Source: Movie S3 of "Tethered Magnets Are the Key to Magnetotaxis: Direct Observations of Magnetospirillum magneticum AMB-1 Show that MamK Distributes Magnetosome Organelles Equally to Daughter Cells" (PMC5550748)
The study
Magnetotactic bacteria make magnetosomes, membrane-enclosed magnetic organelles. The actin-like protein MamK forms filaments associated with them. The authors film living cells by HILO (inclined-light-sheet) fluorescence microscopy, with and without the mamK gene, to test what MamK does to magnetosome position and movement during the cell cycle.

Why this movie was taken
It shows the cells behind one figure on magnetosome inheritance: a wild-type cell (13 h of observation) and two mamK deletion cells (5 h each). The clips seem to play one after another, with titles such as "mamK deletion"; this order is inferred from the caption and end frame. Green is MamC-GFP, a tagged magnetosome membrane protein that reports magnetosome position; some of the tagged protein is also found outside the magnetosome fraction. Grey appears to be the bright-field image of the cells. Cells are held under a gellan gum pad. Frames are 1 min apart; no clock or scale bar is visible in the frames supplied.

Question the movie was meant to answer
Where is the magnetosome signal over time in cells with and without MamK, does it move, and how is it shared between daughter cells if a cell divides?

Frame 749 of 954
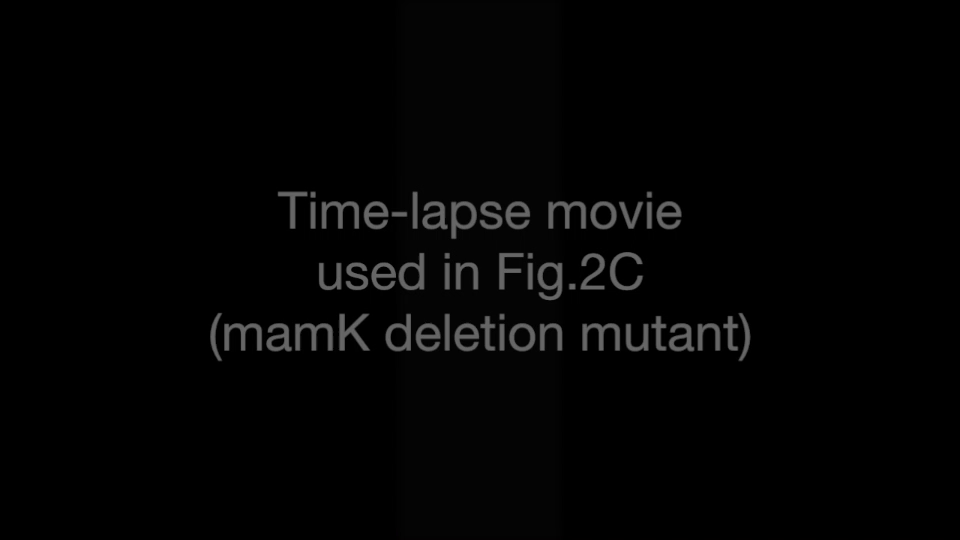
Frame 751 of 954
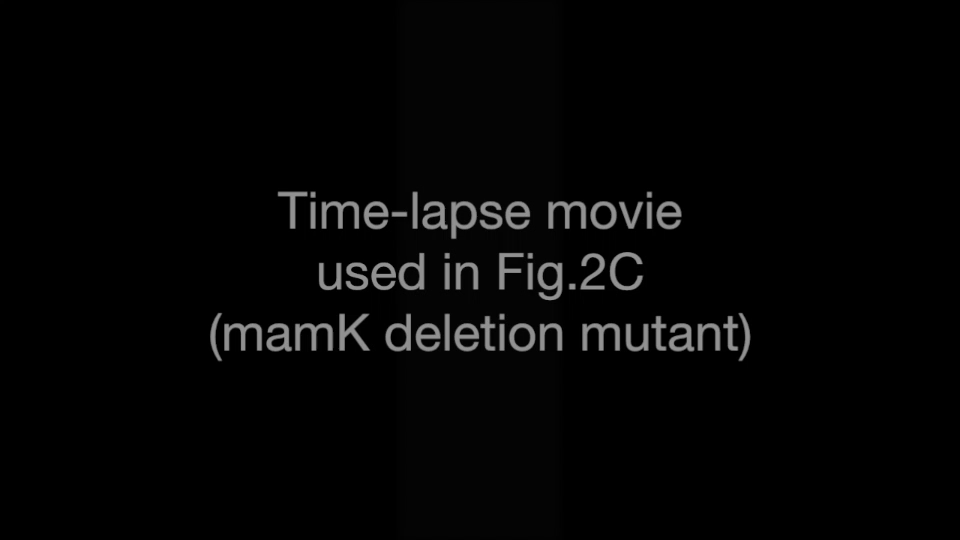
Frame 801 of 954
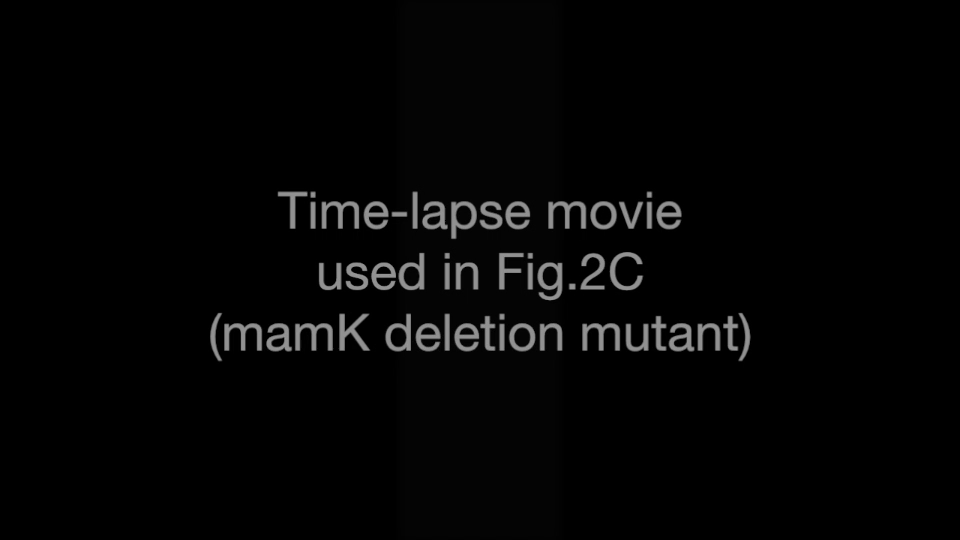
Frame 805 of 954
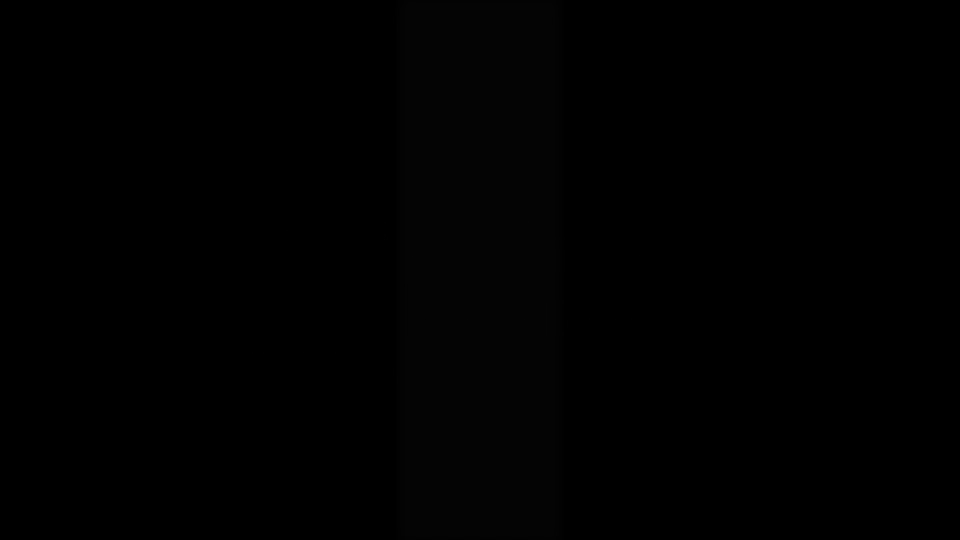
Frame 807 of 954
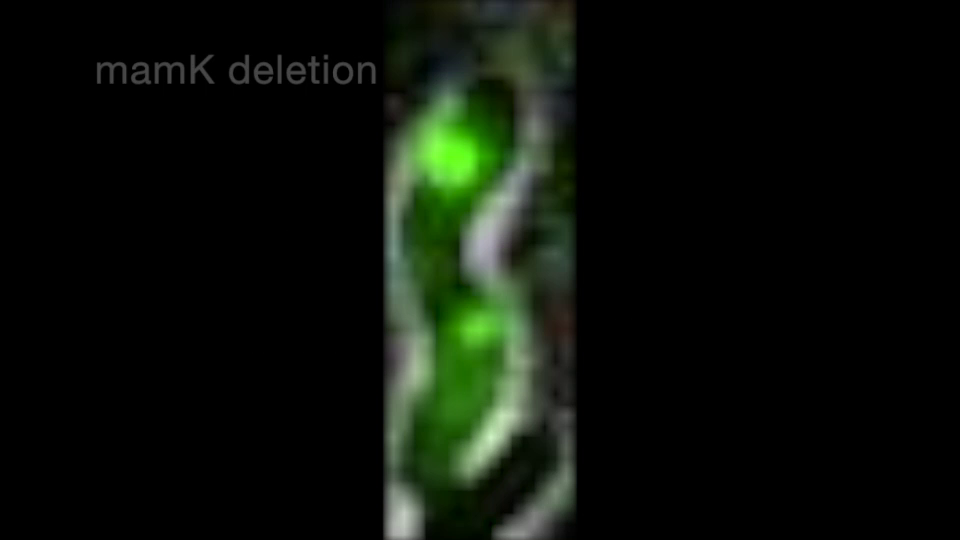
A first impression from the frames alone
A magnetosome group slides along the cell without MamK, in a burst after a still phase. The frame-by-frame notes record this group moving about a quarter of the cell length toward the far pole through intermediate positions, while the side wall kept its shape. It had held a similar place between frames 807 and 817. Whole-group displacement without merging or dispersal suggests a loosely tethered cluster that is released, slips and is caught again, rather than continuous free diffusion. The wild-type groups show no comparable excursion. Whether the move is diffusive, driven by cytoplasmic or nucleoid rearrangement, or driven by the remaining MamK-like protein is not known from this movie.

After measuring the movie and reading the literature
Magnet cluster sits still, then jumps without MamK
In one bacterium lacking the filament protein MamK, one fluorescent magnetosome cluster stayed put for about half an hour, then shifted about a micrometre towards the cell end in roughly ten minutes while it brightened; the paper's own kymograph plots this movement and the text calls such motion simple diffusion.

The tests that would show release from a tether could not be run: the movie has no marker for what might hold the cluster, no depth information, saturated green, and samples about 4 min apart. What follows rests on one focus of two, in one cell.

The movement is real. In the second mamK-deletion cell the fainter cluster held its place from frame 807 to 823, then shifted about 100 display pixels, near 1 um on an inferred scale, towards the lower pole, mostly between 825 and 829. The right wall kept its outline, focus quality was steady and bright-field registration barely moved during the fast part, so stage shift and splice do not explain it. The clip packs 5 h into 147 file frames, so the pause lasts about 33 min and the fast part about 8 min.

'Without merging' does not hold. As the cluster set off it nearly doubled in signal while the upper cluster lost about half, with the sum roughly level; scattered signal in the lower half also fell. Either magnetosomes joined it or the clusters changed depth in the light sheet.

'Release after a hold' is only partly supported. The jump is ordinary for the paper's diffusion coefficients (14-16% of simulated runs); the pause is not, at most 1 run in 20,000 being as still at 0.02-0.1 um2/min. Against a special event: one cell in Movie S4 shows a 2-um relocation followed by a stay of over an hour, but its position beforehand was loose, so it does not repeat the tight hold. Automatic search found 3 of 82 mutant and 1 of 91 wild-type tracks, none confirmed by eye. Still periods are common among tracked mutant foci (80% of windows; wild type 92%), with a tracker that favours them. Displacements over 0.7 um in 12 min are rarer in wild type (0.07%) than in the mutant (0.69%), as the paper would predict, but one wild-type excursion of about 0.55 um in this movie was left unexamined.

The source paper already plots the event in the Fig. 2C kymograph, and Fig. 1B shows another mutant focus that sits and then jumps. Its text reports random movement and accrual and concludes simple diffusion from averaged MSD. In M. gryphiswaldense, occasional late random displacement of otherwise static chains is known with ATPase-dead MamK.

My reading: known mobility of unanchored magnetosomes, irregular in time in this focus, with accretion (about 50%). What held the cluster is unknown. The useful remainder is a test: dwell times and step distributions from 1-min raw tracks of many mutant foci, and the same in cells also lacking the MamK-like protein or McaA/McaB.

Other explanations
1. Exchange: part of the upper cluster or scattered lower-half foci travelled and merged with the lower focus, so the displaced peak is partly a new object: about 25% as main cause. For: reciprocal intensities (r=-0.69), roughly level sum, loss of scattered signal. Against: no bright object seen crossing; no residue left at y=325 after 829.
2. Simple diffusion with one coefficient, as the paper concludes: about 10%. For: ordinary jump size; S4 case. Against: the hold in this focus. Size-dependent slowing does not rescue it: the paper finds brighter foci slower, while this one was dim when still and bright when moving.
3. Roll, tilt or depth change in the HILO sheet: about 10%. For: one focus brightens as the other dims; the upper-left wall shows more clearly from 827. Against: right wall and sharpness steady, shift too large along the axis.
4. Active transport by the MamK-like protein, or pushing by nucleoid or septum (division about 33 min later): about 5%, untested.
5. Splice or stage shift: excluded for 823-835; frame differences 2.4-4.8 against 7.1-7.3 at the division jump.

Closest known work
Nearest: PMC5550748 (source, opened): same cell, same movement plotted in Fig. 2C. Left as new: only the measured hold length, its misfit to single-coefficient diffusion in this one focus, and the brightening during the move.
PMC5059902 (opened by passages): M. gryphiswaldense; MamK-driven chain movement that then stops; 'late and random displacement' in a minor fraction of MamK D161A cells, otherwise static. Same: mostly still chain, occasionally displaced when MamK is defective. Differs: species, inactive MamK present.
PMC9512821 (opened by passages): AMB-1 without McaA/McaB; chain positioning and moving MamK filaments. The passages read do not track mamK-null clusters.
Abstracts only: PMC2818848 (second MamK-like protein in AMB-1); PMC8146307 and PMC3636022 (subdiffusion of particles, nucleoid crowding of aggregates in bacteria).
PMC3956598, a paper on glass-like cytoplasm recalled from memory, was not available: a lead only.

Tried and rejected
Looked for this cell in Movie S4 to recover 1-min frames and a scale bar: best correlation 0.60, no convincing match. Automatic still-then-jump search: 3 of 82 mutant against 1 of 91 wild-type tracks, no clear separation; its linker drops tracks at large jumps and favours still foci, so it gives no rate. Counting the S4 relocation as a full repeat was rejected on re-reading a check: its earlier scatter is too wide. First intensity measurement used a crop that cut the left cell edge; redone. Wild-type S3 peaks: typical steps 2-3 px, 95% at or below 9 px, but one 51 px (about 0.55 um) three-step value for the lowest peak was not examined, so 'wild type shows no comparable excursion' is not proved. First-mutant tracking switched between spots and is not used.

